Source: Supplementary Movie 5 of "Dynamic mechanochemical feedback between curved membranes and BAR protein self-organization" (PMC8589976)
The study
The authors make a fluid lipid bilayer in hexagonal patches on stretchable PDMS (a lipid monolayer lies outside the hexagons). They stretch it and slowly release it, so that excess lipid is expelled as tubes and buds, then inject a protein and film these structures. The protein of main interest is the BAR protein Amphiphysin.

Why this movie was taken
It is a control with Neutravidin instead of Amphiphysin. No cells are present. The bilayer is DOPC with 5 mol% biotinylated lipid, filmed after stretch release, before and after injection of 0.25 µM fluorescent (Alexa 488) Neutravidin. Left: fluorescent lipid (rhodamine). Right: Neutravidin, same field. Squares mark regions magnified in the insets (green left, magenta right). Spinning disk confocal, focused by hand slightly above the bilayer; printed clock 1 to 418 s; scale bar 10 µm. The injection time is not stated. File order points to Movie 5, but Movie 4 (non-biotinylated bilayer, 1 µM Neutravidin) has the same layout and cannot be fully excluded.

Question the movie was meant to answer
Where does Neutravidin signal appear, and do the shape, position and movement of the lipid tubes and buds change over time, before and after injection?

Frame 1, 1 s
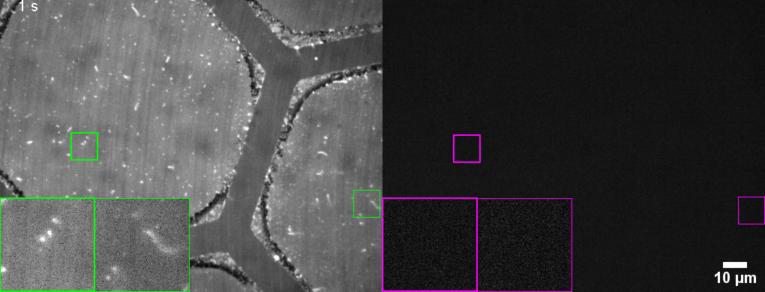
The system is a cell-free membrane: fluid DOPC bilayer fills hexagonal patches on PDMS, and a lipid monolayer, dimmer as expected for a single leaflet, covers the strips between them. Stretching lets the supported bilayer take up extra lipid. On release the substrate shrinks, and because the membrane can barely compress in area, it expels the surplus as buds and tubes, probably still joined to the bilayer by narrow necks. The rhodamine lipid shows these as bright puncta and short, curved rods scattered over the patches. One magnified region holds a cluster of compact, bud-like spots, the other a bent tube about 5 µm long, whose curved outline suggests a slack, flexible membrane. Lipid also collects irregularly along the patch borders, beside dark gaps.

Neutravidin is a tetramer that binds biotin almost irreversibly but, unlike Amphiphysin, has no curved BAR domain. If biotinylated lipid is present throughout, it should coat flat and curved membrane alike, testing whether protein attachment and crowding alone can reshape tubes.

At 1 s the Neutravidin channel is at background over patches, borders and tubes, so no detectable protein is bound, consistent with a time before injection. The buds and tubes therefore owe their shapes to the stretch release, and are the baseline for later comparison.

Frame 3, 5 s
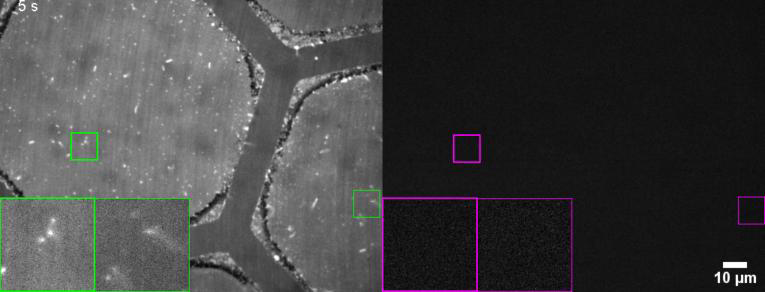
The lipid tubes are flexing and swinging while their bases stay put, as expected for soft, slack membrane driven by thermal motion in water. In the magnified region, one end of the bent tube keeps its place and stays bright, while the rest straightens and fades, probably because it tilts out of the focal plane. In the same patch, a tube beside a bud pivots from lying nearly flat to oblique within about 2 s and then looks shorter, and an arched tube straightens. Another tube now reaches from a patch edge over the monolayer strip. Fixed bases with mobile free ends support the earlier guess that tubes remain joined to the bilayer. Because tubes point in different directions, a single uniform flow is unlikely to explain the motion, though local currents could contribute.

The bud cluster rearranges only slightly, and the patches hold their outlines. Neutravidin remains at background, so this movement needs no detectable bound protein and sets the baseline for mobility.

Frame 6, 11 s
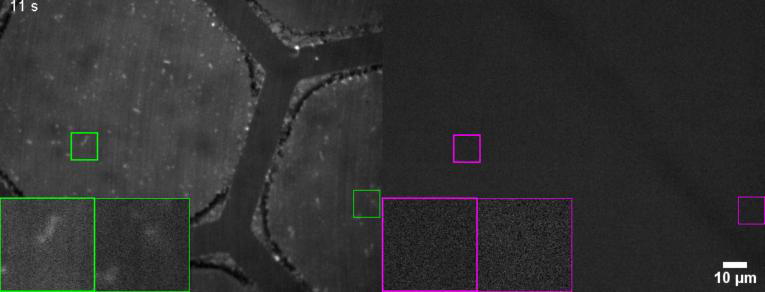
The Neutravidin channel brightens abruptly, but this is probably not protein reaching the membrane. Its signal jumps within one 2 s step at 7 s, to about 1.6 times background and then 1.8 times by 11 s, almost evenly over patches and strips, with no outline of patches, buds or tubes. The lipid begins to lose focus in the same frame. A sudden change in both channels fits handling of the sample, stray light or a detector shift better than gradual mixing, although a little dissolved protein entering at that moment cannot be excluded. A faint diagonal dark band by 11 s follows no membrane feature; it may be a shadow or uneven light.

The tubes keep pivoting about nearly fixed positions: two in the large patch swing through several orientations yet stay short and rod-like, so no shape response is evident. The magnified long tube shrinks to a faint spot and the bud cluster blurs into one bent outline, but both are out of focus, so neither is evidence of reshaping.

Lipid dims and blurs everywhere, most at 9 s, then partly sharpens, suggesting mainly a focus shift rather than lipid loss.

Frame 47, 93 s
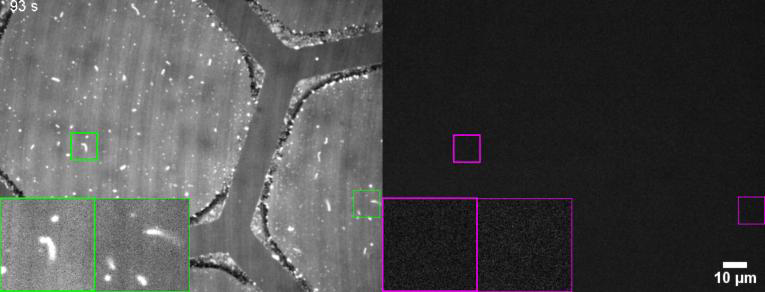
The tubes keep swinging and bending for more than a minute without a lasting shape change, as slack, anchored membrane would in thermal motion. As focus recovers, the lipid brightens and the long magnified tube reappears, supporting the view that it had left the focal plane rather than been lost. From 39 to 93 s it pivots about roughly the same site, from oblique to steep and then nearly flat, with its far end fading as it leaves focus. In the other magnified region, one bud stays nearly fixed while a short tube beside it turns, briefly forms a Y-like outline where the two overlap, and ends hooked. That cluster is therefore probably a tube plus one or more buds.

The Neutravidin haze fades slowly back toward its starting level and never outlines membrane, which again favours stray light or a detector change over lasting protein arrival. If the bilayer is biotinylated, sustained exposure to Neutravidin should leave bound signal, so these movements are probably still pre-injection baseline.

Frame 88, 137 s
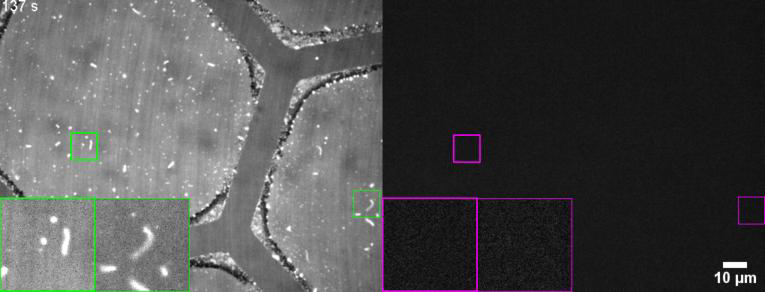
The tubes keep wriggling without a lasting change of form, and Neutravidin stays at background, so this still looks like the protein-free baseline.

The first magnified group now resolves into two buds and a separate tube about 3 µm long. Both buds hold their positions while the tube turns between them, crosses one to recreate the Y outline at 110 s, and stands clear by 137 s. The earlier hook was therefore probably the tube overlapping the second bud, not a bend. Neither tube end stays exactly fixed: the tube wanders by about a micrometre, so its presumed neck may drift within the fluid bilayer rather than being rigidly pinned.

The longer tube pivots, folds sharply at 123 s, nearly straightens by 130 s, then curves again. Such reversible bending fits thermal undulation of a soft tube whose length is probably close to its persistence length. Different tubes turn independently, again arguing against one uniform flow.

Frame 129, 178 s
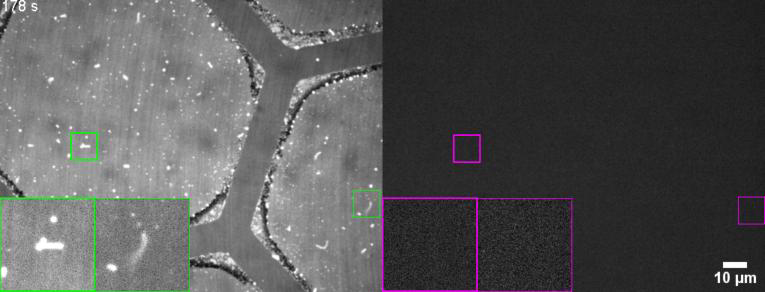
Labelled Neutravidin may now be entering the liquid above the membrane. Its signal is flat until about 150 s, begins to lift by about 155 s, then climbs ever faster to 178 s as an even haze over patches and strips. No patch, bud or tube stands out in it, so there is still no sign of binding. The brief rise near 7 s faded, so this one counts as arrival only if it persists or begins to outline membrane; stray light remains possible, but the smooth onset fits mixing better than the earlier jump did.

The lipid structures do not respond yet. Both magnified buds hold their places, while the tube beside them swings upright, nearly flat, upright again, bends briefly at 164 s, and by 178 s lies flat across the lower bud without lasting fusion being evident. The longer tube bends, almost leaves focus at 164 s, reappears with a double bend at 171 s, then fades. Its middle wanders by 2–3 µm, suggesting a long flexible tether or a mobile neck. These excursions resemble the baseline, so thermal motion still explains them.

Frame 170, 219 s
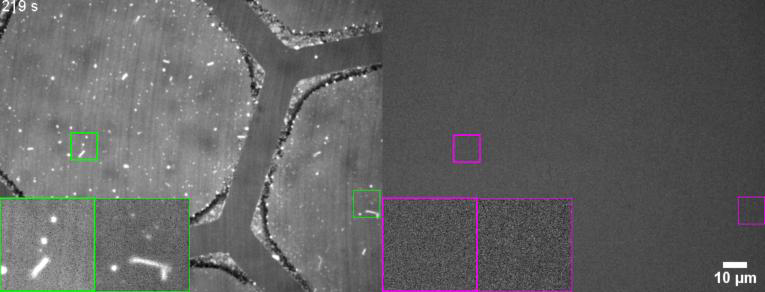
Labelled Neutravidin is now probably accumulating in the liquid above the membrane. Its haze keeps climbing from 178 to 219 s, well past the earlier transient, which makes arrival more likely than drift, though it still outlines no patch, bud or tube. An even signal over patches and strips could hide some binding, because each offers one exposed leaflet. Bound protein should still make tubes and buds stand out, however, so most of the signal is probably dissolved. Either too little has bound to detect, or this bilayer lacks accessible biotin.

The membrane shows no response. The short tube pulls clear of the lower bud by 185 s, leaving it intact, so their overlap was not fusion. It then turns oblique, touches the bud again and separates by 219 s. The long tube wanders mostly out of focus, then reappears at about its original 5 µm, so it has neither shortened nor broken up. At 219 s it seems sharply bent only because a separate rod, 1–2 µm long, lies against its end; the rod was turning on its own from about 211 s.

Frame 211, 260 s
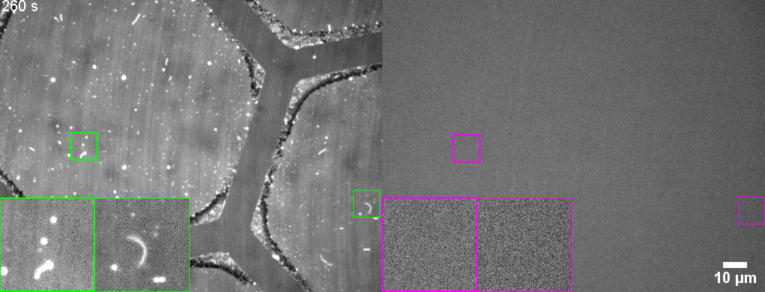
Several tubes in the large patch collapse into compact, round bodies and stop turning, the first lasting change in the membrane. Three short rods, each 2–4 µm long, swing as before and then become round within about 4 s, near 236, 248 and 252 s, and none swings again. Tubes standing on end would also look round, but earlier that posture lasted only seconds. Tubes can relax to buds without protein, so the cause is open; several doing so within about 20 s, roughly 80–100 s after the haze began, suggests bound protein still too sparse to see. The magnified short tube follows: it turns freely until about 250 s at nearly 4 µm, then becomes kinked, thicker at one end and shorter. The two buds beside it stay put.

The neighbouring patch has not changed in the same way. Its long tube still flexes freely, through a shallow S at 246 s into a smooth arc by 253 s and another at 260 s, and stays about 5 µm long. A short rod still turns beside it.

The Neutravidin haze keeps rising but traces no tube, bud or patch border. Slow binding is plausible: on biotinylated bilayers, Neutravidin attached much more slowly than streptavidin [PMC9316181].

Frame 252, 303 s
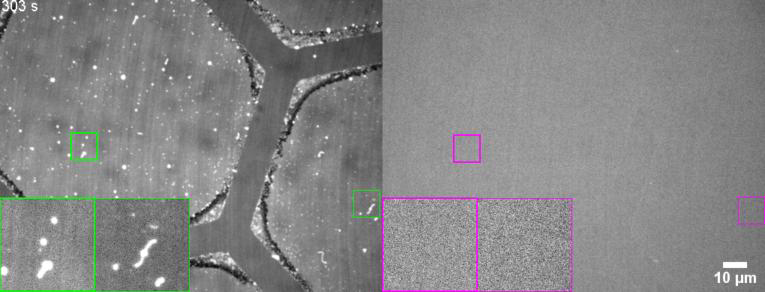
Tube movement is dying out across both patches, and the tubes are folding up. In the large patch another rod becomes round near 268 s, and the magnified short tube no longer swings, holding about 2.8–3 µm. The neighbouring patch now follows: near the long tube's region a short rod bends and draws into a compact body between 270 and 278 s, which looks like folding rather than tilting. One longer tube there tightens into a hook, and another settles into an S.

The magnified long tube makes its last broad swings before about 273 s. It then bends almost in place, still about 5.4 µm end to end at 280–290 s, and draws into a zigzag about 4.5 µm long by 300–303 s. The two buds keep their positions. Thermal motion alone does not explain why so many independent tubes lose it within about a minute. My guess is that sparse Neutravidin tetramers, each with several biotin sites, have begun to crosslink membrane; spontaneous relaxation or crowding could contribute.

Dissolved Neutravidin still accounts for most of the haze, which climbs more steeply from about 270 s. A few faint specks lie near patch borders, and the buds are at most barely above background, so tube arrest precedes any clear coat.

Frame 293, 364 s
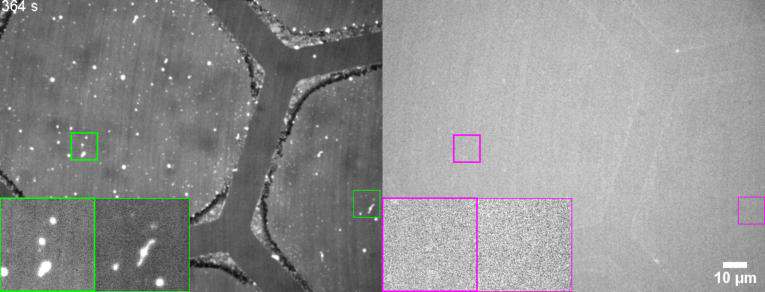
The tubes remain arrested, and now they slowly compact without pivoting. The long tube's zigzag does not reopen but shortens steadily from about 4.5 to 3.9 µm, while the short tube goes from about 2.8 to 2.4 µm and becomes a squat rod. In the neighbouring patch, one hooked tube stays hooked, while the S-shaped one closes up into a stub with a bead-like thickening. Rods that had rounded up stay round and still, and the buds keep their positions. The persistence rules out a brief thermal lull.

Neutravidin begins to show on membrane. It faintly traces patch borders as thin lines from about 330 s, and the border specks brighten. Taken over many buds and many frames, their Neutravidin signal rises above the surrounding haze from about 300 s, reaching roughly 1% of it by 340 s; the magnified buds and short rod are among those marked. The long tube is still not clearly marked. Protein becomes detectable only after movement has largely stopped, though a thin coat would be hidden by the haze. My guess remains that multivalent Neutravidin crosslinks tube membrane to itself or to the bilayer beneath, folding and arresting it. Crowding, weak adhesion or ordinary relaxation could contribute.

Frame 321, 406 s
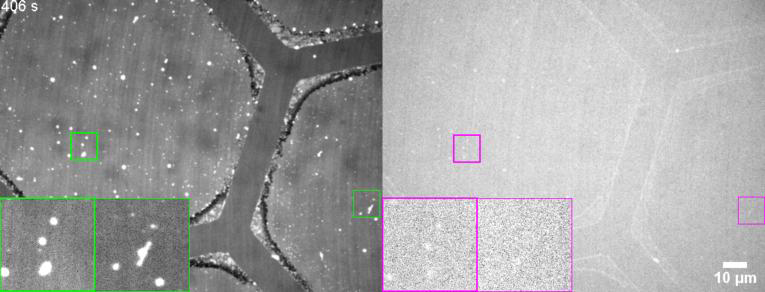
The tubes remain arrested, now for well over a minute and a half, and still contract slowly while Neutravidin gathers on the membrane. The long tube stays a stubby rod that neither pivots nor reopens, yet shortens from about 3.9 to 3.5 µm; the short rod goes from about 2.4 to 2.2 µm. The buds keep their places, as does a hooked tube in the same patch as the long one. Continued slow shortening without swinging fits membrane being drawn together by crosslinks or adhesion, though neither is directly visible, and tubes also relax toward buds on their own.

The Neutravidin haze still rises, and thin lines along the patch borders sharpen gradually, probably because protein collects on folded or exposed edge lipid. The buds and short rod in the first magnified region are now faintly visible in single frames, and similar specks dot the large patch; on average the buds exceed the haze by about 1.5%. The long tube shows at most a trace. The membrane was arrested before its protein coat became visible. Without a curved scaffold, the bound protein has produced no new tubes or visible breakup.

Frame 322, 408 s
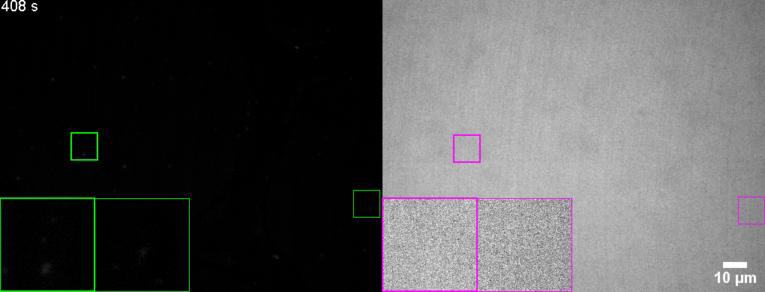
The lipid membrane has almost certainly left the focal plane rather than been lost. Within 2 s, patches, strips and borders go dark together, yet faint traces of the two magnified buds, the short rod and the thick middle of the long tube remain where they stood at 406 s. Protein-driven detachment or bleaching would hardly act so fast and uniformly, and the fine Neutravidin lines along the borders vanish at the same moment.

This unplanned optical section helps separate dissolved from bound protein. The Neutravidin haze persists while the lipid signal nearly disappears, so much of it probably comes from the liquid above, as I inferred earlier. The border lines lie at the membrane, consistent with protein collecting there. The haze also drops modestly, which could mean that an even, bound layer contributed at 406 s, but the direction of the focus shift is unknown. Nothing here tests whether the tubes remain arrested.

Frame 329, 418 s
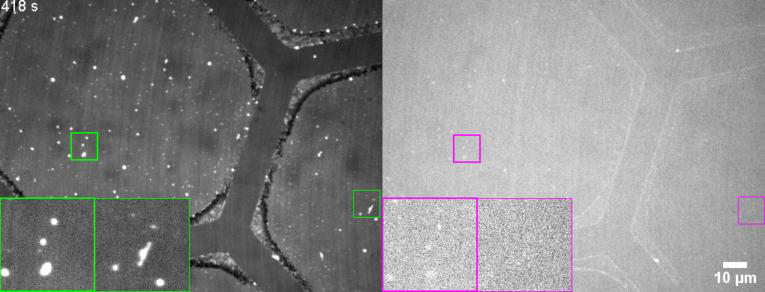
Neutravidin is on many buds, with its signal still weak against the dissolved protein. Once focus returns at 411 s, and through 418 s, three faint Neutravidin spots in the first magnified region match the two buds and the short rod, now a compact oval about 2 µm long. Similar specks mark other lipid puncta and a bright lipid rod near a patch edge, and the border lines reappear with them. Bud signal averages about 2% above the haze. Because the buds and borders lost this signal out of focus and regained it together, the protein sits at the membrane, as expected for binding to biotinylated lipid, although weak nonspecific adsorption cannot be ruled out from this movie alone. The long tube has at most a trace, so its protein is sparse or hidden by the haze.

All lipid structures return in place, confirming a focus loss, although patch lipid stays about a quarter dimmer, so the plane is probably not quite the same. The long tube stays a stubby rod a little over 3 µm long, still arrested. Overall, rods rounded up, longer tubes folded and shortened, and movement stopped as Neutravidin built up, without visible new tubes or breakup. Crosslinking by a multivalent protein remains my best guess; relaxation, crowding or adhesion could contribute.

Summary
The system is a cell-free, fluid lipid bilayer in hexagonal patches. Releasing the stretch left it with surplus area, stored as buds and slack tubes that were already present at 1 s. The tubes are probably joined to the bilayer by necks that can drift a little. Until about 235 s the tubes pivoted, bent and reopened while the buds kept their places, as expected for soft membrane in thermal motion.

After an abrupt, unexplained jump near 7–11 s that faded, the Neutravidin channel climbed steadily from about 155 s as an even haze, probably mostly dissolved protein. From about 236 to 278 s, short rods in turn became compact and round, first in the large patch and then in its neighbour, and stopped turning. Longer tubes folded into hooks or zigzags, and by about 300 s movement had nearly ceased. The arrested tubes then shortened slowly to the end. Neutravidin became detectable on buds, averaged over many, from about 300 s, traced patch borders from about 330 s, and marked buds in single frames by 406–418 s. A loss of focus at 408 s was reversed by 411 s. My best guess is that sparse, multivalent Neutravidin crosslinked the tube membrane or stuck it to the bilayer. No new tubes or obvious breakup appeared.

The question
The movie largely answers this. Neutravidin signal appears first as a featureless haze (from about 155 s), then faintly on borders and buds (about 300–340 s), and finally as clear border lines and weak spots on buds and a compacted rod (406–418 s), about 2% above the haze. The long tube is never clearly marked. Buds keep their positions throughout. Tubes move freely for about 80 s after the haze begins, then round up or fold and stop between about 235 and 300 s, staying so at 418 s.

The injection time is not stated, so before and after can be separated only by the haze. Supplementary Movie 4 shows a different field, so this is the biotinylated bilayer of Movie 5. In Movie 4, without biotin but at 1 µM, the haze outlines no buds or borders, and tubes still swing many minutes into it. That comparison favours biotin binding as the cause of the arrest, although its lipids also differ.

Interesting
1. Tubes stopped moving before Neutravidin was detectable on them. A few crosslinks might suffice to arrest soft membrane, and slow attachment fits other work on Neutravidin and biotinylated bilayers [PMC9316181]. I am fairly sure of the order, within a detection limit set by the haze, but unsure of the cause. Neutravidin preblocked with biotin, or a monovalent variant, would separate crosslinking from crowding, and washing out free protein would expose bound signal.

2. Tubes became compact: several rods turned round within about 4 s each, the long tube went from about 5 to just over 3 µm, and a short tube from nearly 4 to 2 µm. Tubes also relax to buds without protein, as in Supplementary Movie 3, but there over many minutes. One rod here visibly bent before becoming compact, which suggests folding; coiling, widening or draining into the bilayer are possible too. Fast z-stacks with calibrated lipid intensity, or super-resolution imaging, could measure width and area.

3. Neutravidin collected along patch borders, where lipid is irregular. Folded membrane or exposed biotin could explain this; the absence of such lines in Movie 4 makes purely nonspecific adsorption less likely. Comparing biotin-free bilayers of the same lipids at equal dose, then adding excess free biotin before the protein, would test specificity.

